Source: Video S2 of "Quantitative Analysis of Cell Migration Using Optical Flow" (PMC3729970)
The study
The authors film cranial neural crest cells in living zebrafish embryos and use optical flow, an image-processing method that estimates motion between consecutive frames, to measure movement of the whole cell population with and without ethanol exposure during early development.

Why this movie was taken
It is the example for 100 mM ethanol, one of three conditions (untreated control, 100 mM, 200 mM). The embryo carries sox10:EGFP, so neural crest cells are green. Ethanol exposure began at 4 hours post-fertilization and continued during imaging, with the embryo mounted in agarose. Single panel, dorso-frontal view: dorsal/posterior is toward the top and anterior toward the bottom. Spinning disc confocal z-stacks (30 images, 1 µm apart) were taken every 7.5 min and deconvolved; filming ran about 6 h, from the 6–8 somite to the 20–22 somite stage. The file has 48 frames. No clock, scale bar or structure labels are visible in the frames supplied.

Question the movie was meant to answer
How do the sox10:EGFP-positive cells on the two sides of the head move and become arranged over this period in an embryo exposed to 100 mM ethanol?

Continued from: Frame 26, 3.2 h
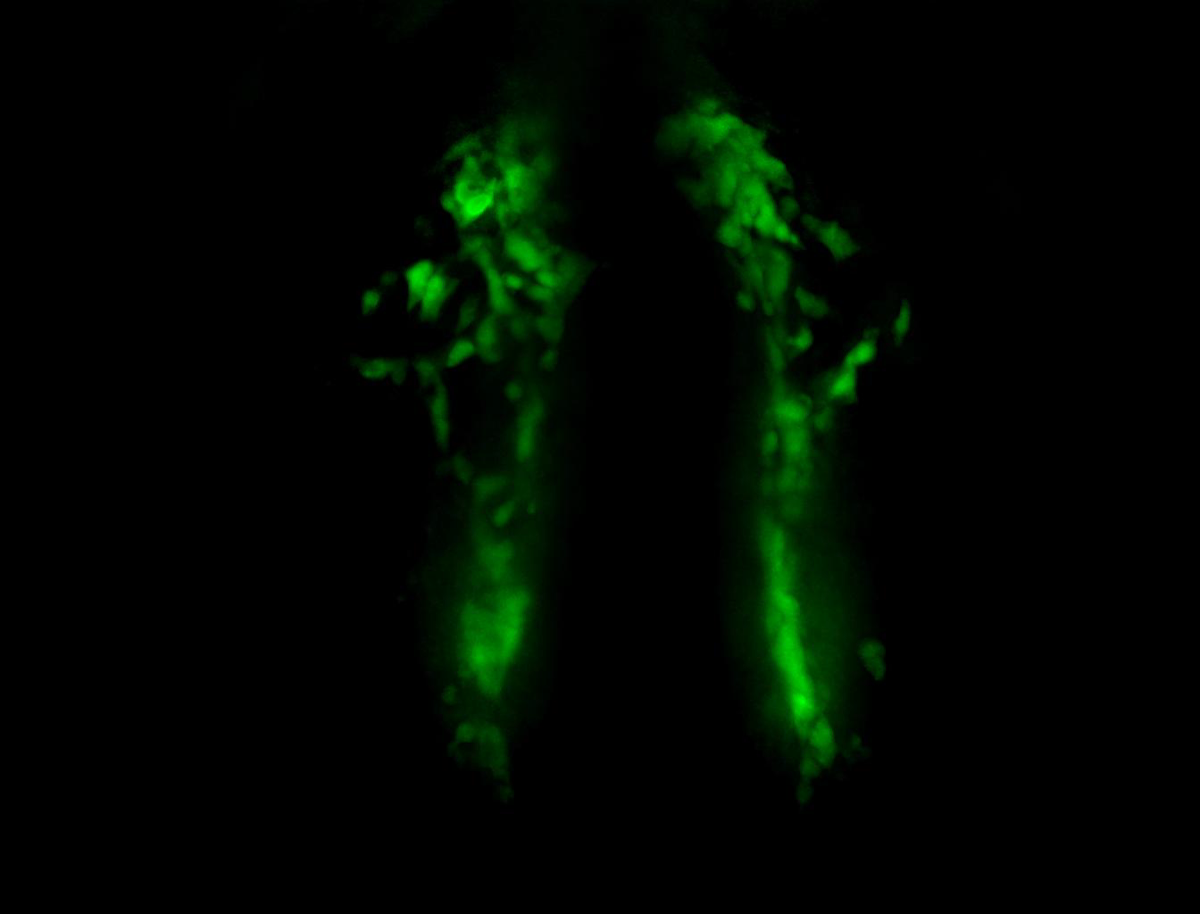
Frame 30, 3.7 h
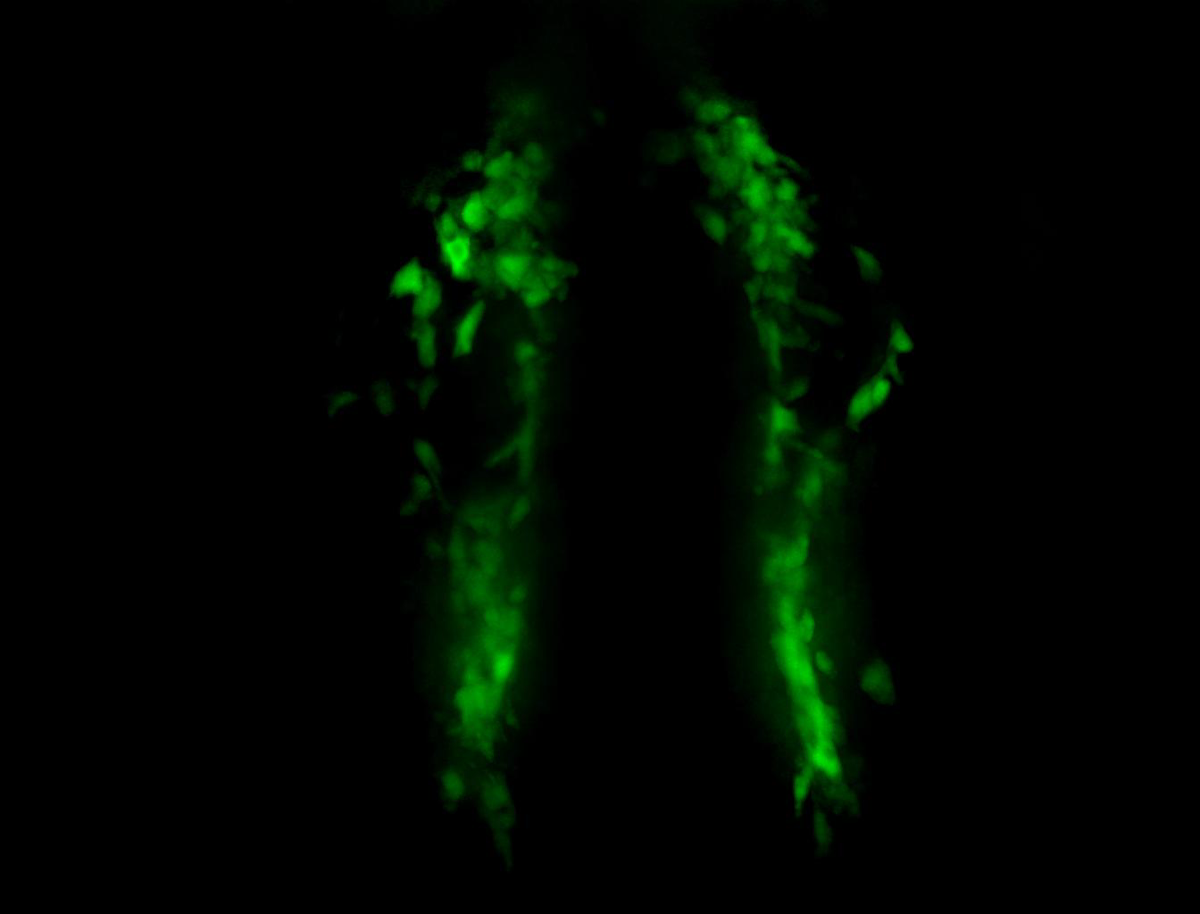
The crest is completing its separation into anterior and posterior groups, and the two sides are becoming more alike in layout. The lagging side's anterior group lengthens, and both vanguards keep advancing and stay level. Its densely packed front also moves forward, but so does the cord's, so it still trails by most of the distance it did at 3.2 h. Leaders have therefore drawn level before the followers behind them. The lagging side's posterior cells gather into a compact cluster, probably through cohesion, linked to the stream by only a thin medial strand of elongated cells. On the cord side the neck also thins, as cells ahead of it disperse or move on.

One stream cell there briefly joins the outer chain through a long process, then loses that link, consistent with contact-triggered retraction. The outer cells remain a short chain, so the two routes can exchange contacts without merging.

A bright posterior cell on the lagging side rounds up and then enlarges again; mitotic rounding is possible, but no daughters are resolved. The midline-directed projection has blunted, so it was probably a protrusion or shifting cells rather than a route into a brain furrow.

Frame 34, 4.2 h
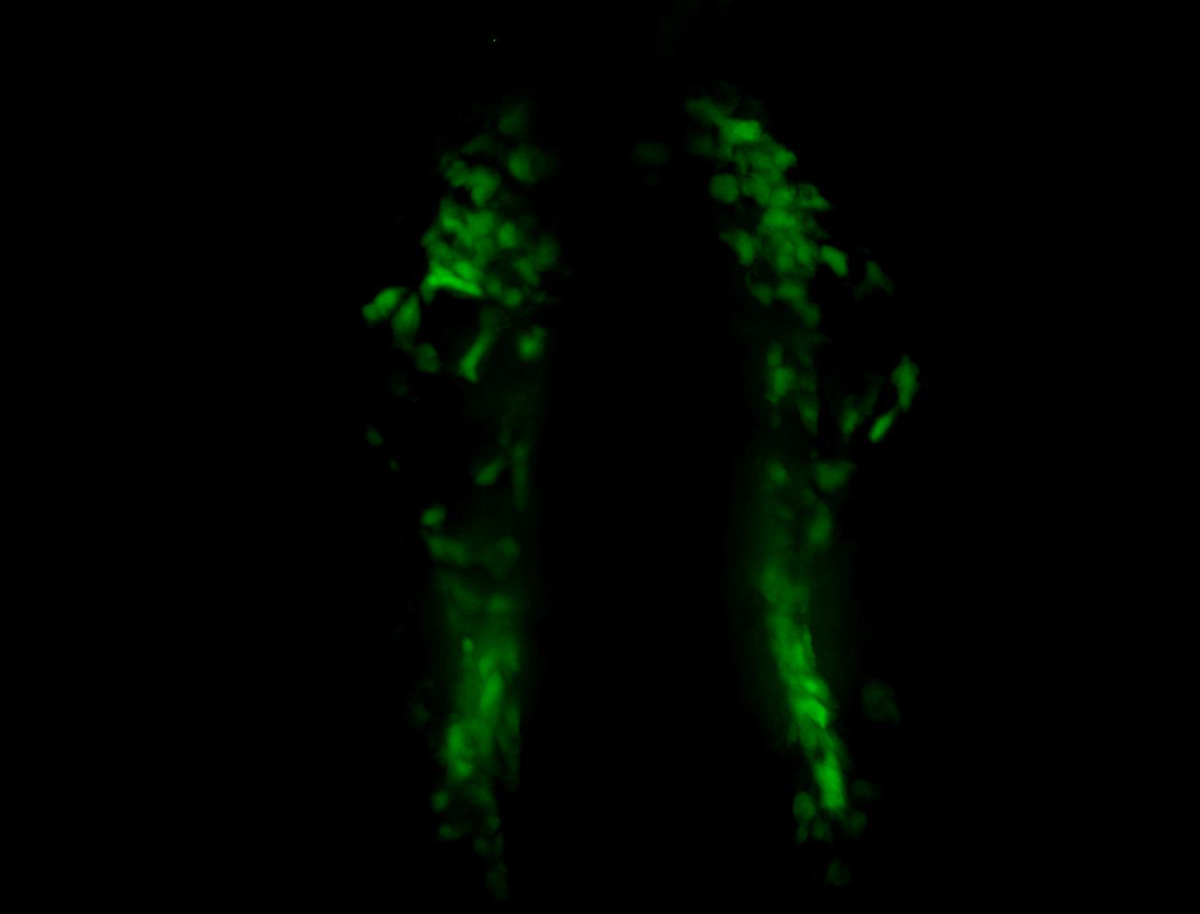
The crest's anterior and posterior groups are now joined only by scattered single cells, so the streams are losing their follower supply. On the lagging side the medial strand breaks into separate elongated cells, and on the cord side a sparse gap opens behind the neck; sinking cells could exaggerate both. Both dense fronts still creep forward, but the lagging one moves faster and has regained roughly a third of its remaining deficit. The vanguards break into several small, often rounded cells, probably because the leaders are dispersing.

On the cord side, a neck cell bends outward toward the outer chain, then the contact is lost. Extra cells now lie at the chain's inner end, so the routes may exchange cells as well as contacts, contrary to my last note. On the other side, outer cells reach the rear of the anterior group, supporting the idea that they join it.

That side's posterior cluster loosens outward, and from about 3.9 h its cells arch around a round unlabelled space that is still open now, either a gap or an obstacle. At its edge a bright, compact cell is followed by elongated cells, and no division is resolved.

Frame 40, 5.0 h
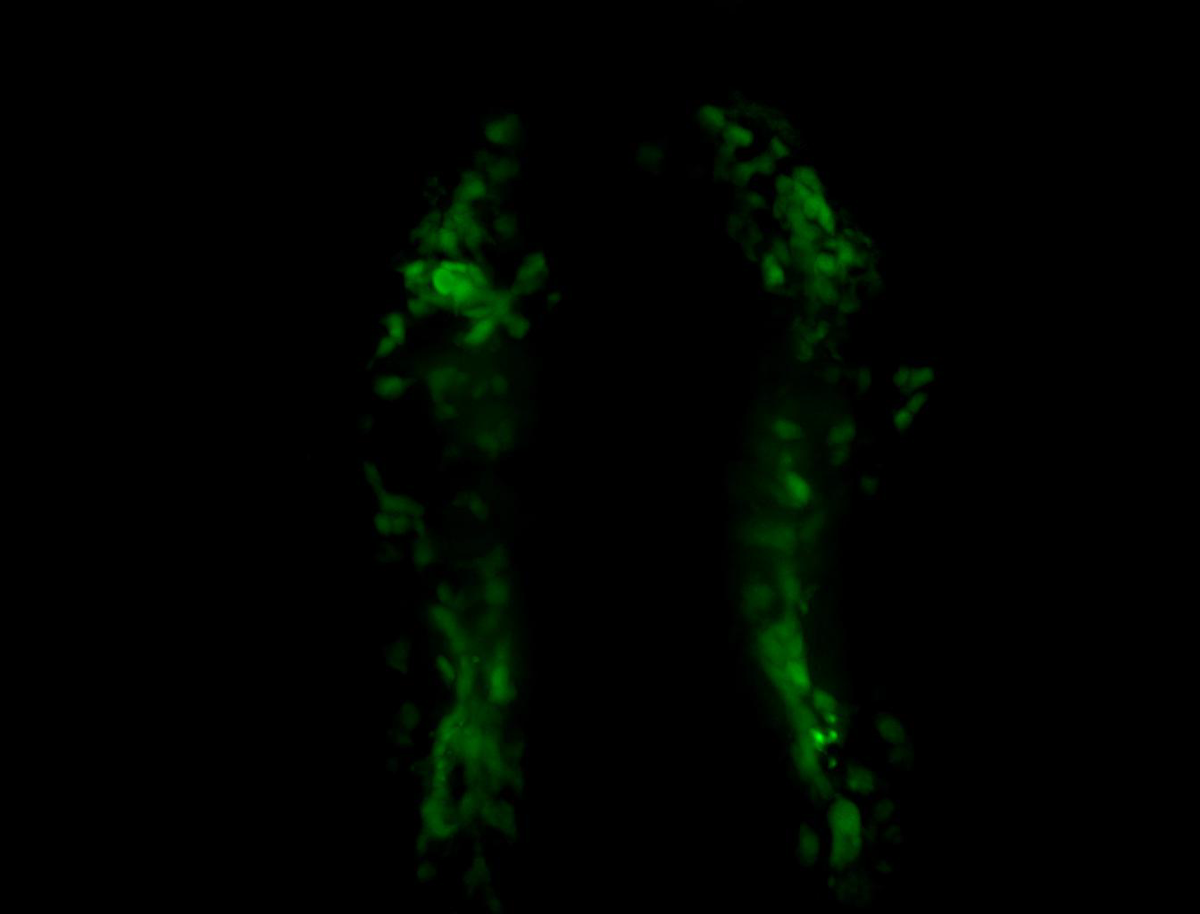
The anterior crest groups are changing from streams into spreading mesenchyme, and the lagging side's dense front has nearly caught up, trailing by about a third of its 3.2 h distance. That front opens into strands around gaps, and dim cells appear along its outer edge. On the cord side the front narrows and a large, elongated cell or tight cluster pulls ahead of it, flanked by scattered small cells.

On the formerly lagging side, outer cells now form a broken arc from posterior cluster to anterior group, probably skirting the eye, as the medial strand fades, perhaps by sinking. The space arched over by the posterior cluster closes after nearly an hour; it may have been a gap, or cells may have moved over an unlabelled structure, and the untreated embryo shows a similar space. A spindle-shaped cell stretches along the cluster's medial edge, then shortens and rejoins neighbours, consistent with probing.

Beside the cord, a bright, compact body stands out by about 4.4 h, then breaks into several small, bright fragments that stay well behind the advancing front. This sequence suggests a dying crest cell, though no death marker is present. Ethanol increases neural crest apoptosis in other studies (PMC7561719), but one such event does not show an ethanol effect.

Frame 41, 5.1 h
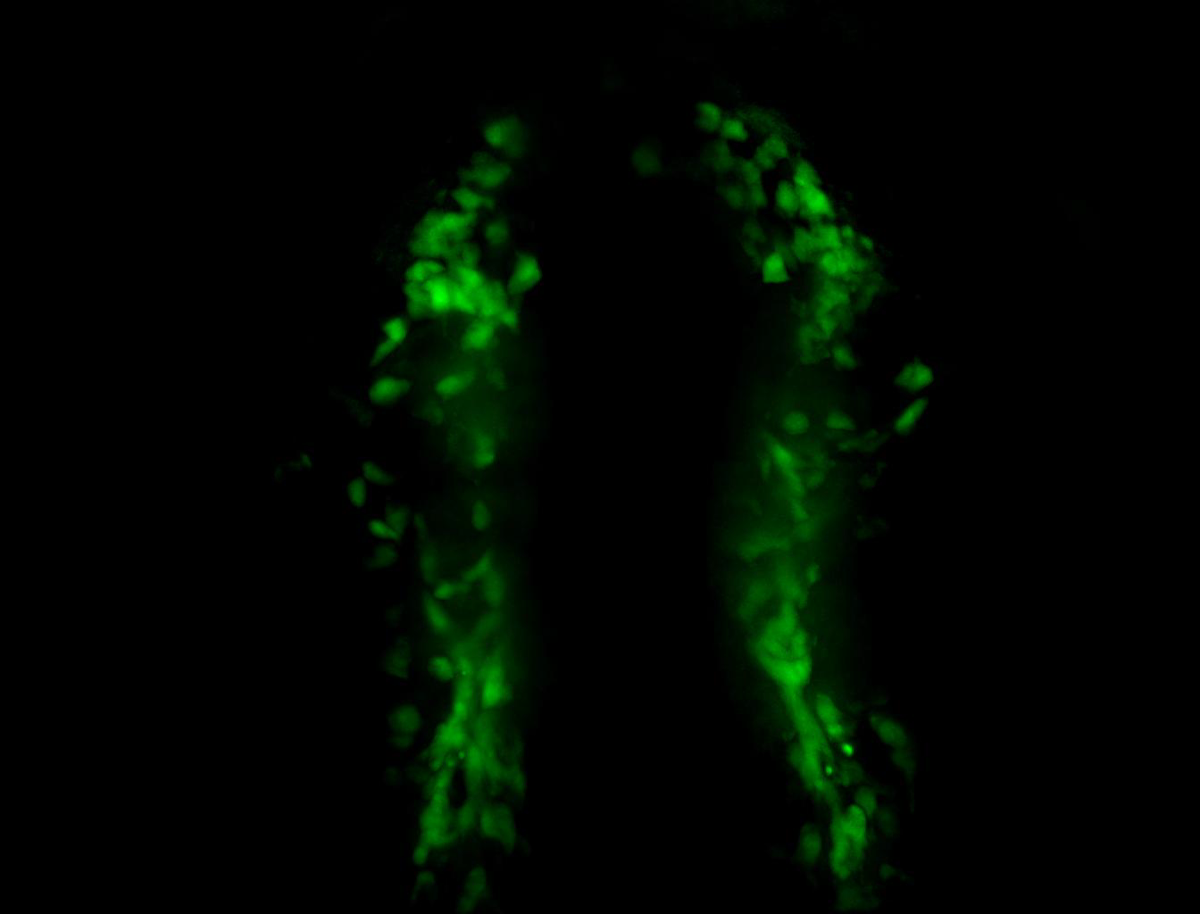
The crest's overall layout barely changes in this single interval, and both anterior fronts move only slightly. EGFP brightens in nearly all cells at once, too abruptly for a rise in sox10 expression, so a change in imaging depth or signal scaling is more likely.

On the formerly lagging side, separate rounded and elongated cells are visible again between the posterior cluster and anterior group. The medial strand's fading was therefore at least partly an imaging effect, and scattered followers still occupy this path. Outer cells there now appear mostly as discrete bodies, a loose file rather than a linked arc, consistent with brief contacts between migrating mesenchymal cells.

On the cord side, the large leading body shows internal boundaries, favouring a tight cluster over one cell. The bright fragments behind it are reduced to two separated specks. If they are debris, they may be dispersing or being cleared, but no engulfment is visible and ethanol's role remains untested.

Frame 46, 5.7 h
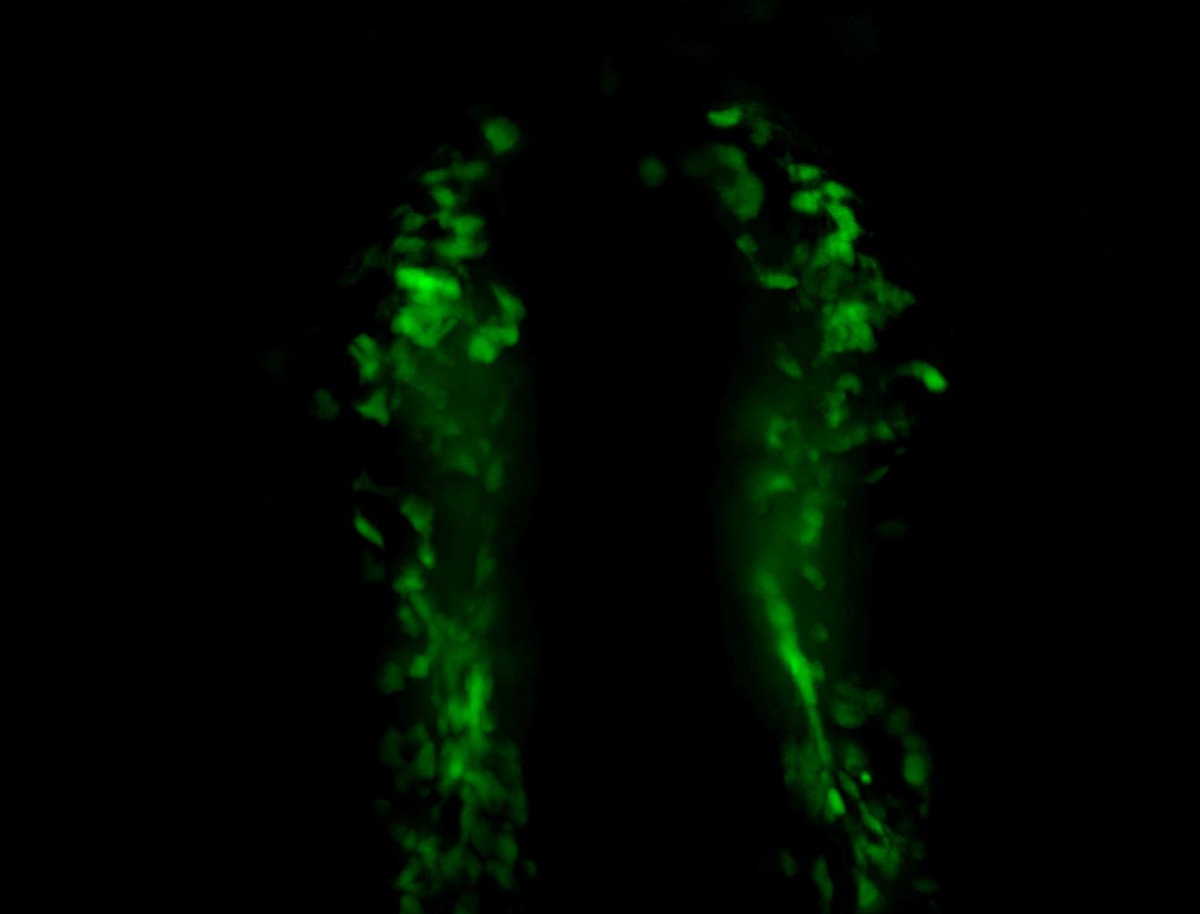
Both anterior crest groups are now dispersing into separate cells, the transition expected as streams settle into facial mesenchyme. Their foremost cells reach the edge of the imaged field, first on the formerly lagging side, so how far they still advance cannot be judged. On that side, the paired strands at the front break up into many small cells that fill the gap between them and spread outward. Outer cells there turn inward and line up with the rear of this group, strengthening the idea that they join it.

On the cord side, the broad stretch behind the front narrows steadily to a thin, taut strand, probably as cells move on or sink without replacement. The large leading body loosens into elongated cells, confirming a cluster, while rounded cells accumulate along its outer flank. One bright speck clearly remains, slightly farther forward, so it is probably carried with the tissue.

The posterior groups also divide internally, with a medial subcluster pulling away on one side and inner and outer files parting around a gap on the other, which may prove transient. Ethanol's contribution remains undetermined.

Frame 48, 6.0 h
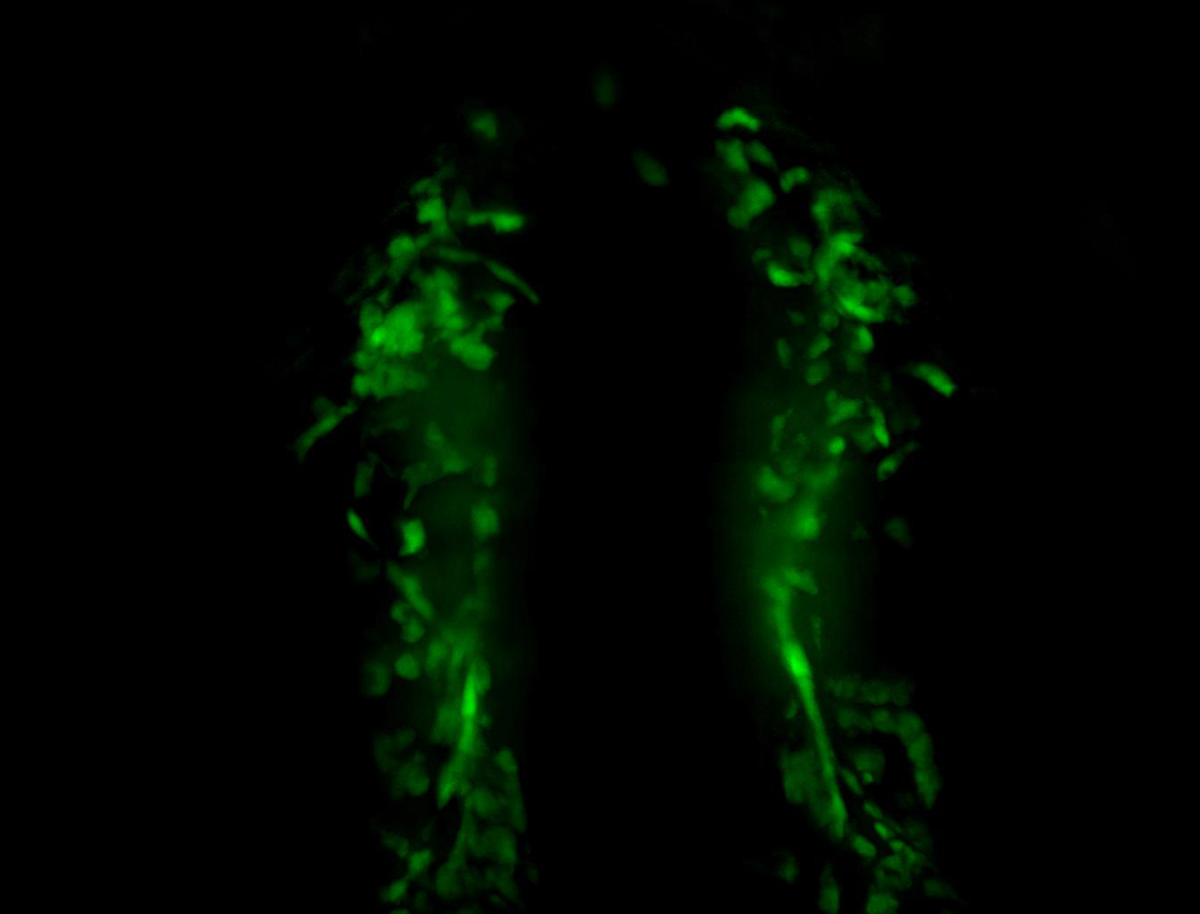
Both anterior crest groups now share a similar layout, a narrow axial strand surrounded by dispersing mesenchyme. On the formerly lagging side, the packed core narrows to a thin bright spindle like the cord's taut strand, probably as neighbours move off or a few cells align along a confined path. On the cord side, rounded outer-flank cells line up in curved, bead-like rows, possibly following the eye's edge or another unlabelled boundary. One of them becomes bright and round, then is replaced by a longer chain; division is possible but no daughters are resolved. Rearrangement is plain, but the foremost cells on both sides have reached the edge of the imaged field, so whether the fronts have slowed cannot be told.

The posterior groups reorganize faster. The medial subcluster on the formerly lagging side rejoins its neighbours around a brief gap, so its separation was transient. Two spindle-shaped cells then extend from this cluster toward the midline and another reaches outward, consistent with probing in both directions. On the cord side, inner and outer files remain apart, and the large inner body resolves into separate cells.

At 100 mM ethanol, streams on both sides formed and dispersed; ethanol's effect on speed or coordination still needs the control.

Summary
Cranial neural crest cells leave the dorsal neural tube region as motile mesenchyme. They probably combine contact repulsion, mutual attraction and tissue confinement to reach the face and arches. At 0.0 h two dense sox10:EGFP populations flanked the midline, joined by a strand of elongated cells that was largely lost from view by about 1 h. From 0.9 to 1.4 h each population sent a narrow stream forward, probably between brain and eye, and one side led. From 1.8 to 2.6 h other cells took an outer route, and the streams loosened into trains. From 3.2 to 4.2 h anterior and posterior groups separated. The lagging side's scattered leaders drew level by about 3.2 h, and its dense front followed between 3.7 and 5.2 h. From 5.0 to 6.0 h the anterior groups dispersed into mesenchyme around thin axial strands, while loose files persisted between the groups. The posterior clusters kept reorganizing. Late forward travel is uncertain because the foremost cells reach the edge of the imaged field.

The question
The movie answers this partly. Cells on both sides migrated anteriorly, mostly parallel to a midline that stayed nearly free of labelled cells. They were rearranged from compact masses (0.0 h) into tapering streams (1.4 h), then into anterior and posterior groups linked by sparse cells, with outer files (3.2 and 5.0 h), and finally into two elongated, scattered populations (6.0 h). Timing and shape differed between sides, but the overall sequence was shared, so 100 mM ethanol did not abolish paired directional migration in this embryo. In the study's untreated example the dense fronts travelled about 1.4 times as far in the first 1.4 h and nearly stopped advancing by about 2 h; here they kept advancing beyond 5 h. In the 200 mM example they covered less than half the distance seen here in that first period. That order fits dose-dependent slowing, but it compares one embryo per dose, assumes equal magnification and includes head drift. The untreated embryo also had a leading side early on, a split into anterior and posterior groups and outer cells, so these features alone do not indicate an ethanol effect. Its anterior groups stayed more compact. Replicates are needed to test speed, cohesion and symmetry, and depth changes limit cell tracking.

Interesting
One stream led by 1.4 h. Leading cells were level by about 3.2 h, but the dense fronts nearly matched only by about 5 h. The sides may differ in onset yet compensate later, with leaders recovering before followers. I am moderately sure of the lag, less so of compensation, because head tilt could contribute. Three-dimensional tracking in tilt-corrected control and ethanol embryos would test it.

By 6.0 h a thin bright strand ran through each anterior group. It could be a few aligned cells on a confined path, or a sheet of cells seen edge-on. I am confident of the strand, unsure of its nature. Mosaic membrane labelling, with the brain and eye counterstained, would distinguish these.

Beside the cord, a bright compact body at about 4.4 h broke into small fragments by 5.0 h, and fewer remained afterwards. This could be a crest cell dying and being cleared; my confidence is low to moderate. Live Annexin V imaging with a macrophage reporter, compared across doses, would test death and engulfment.

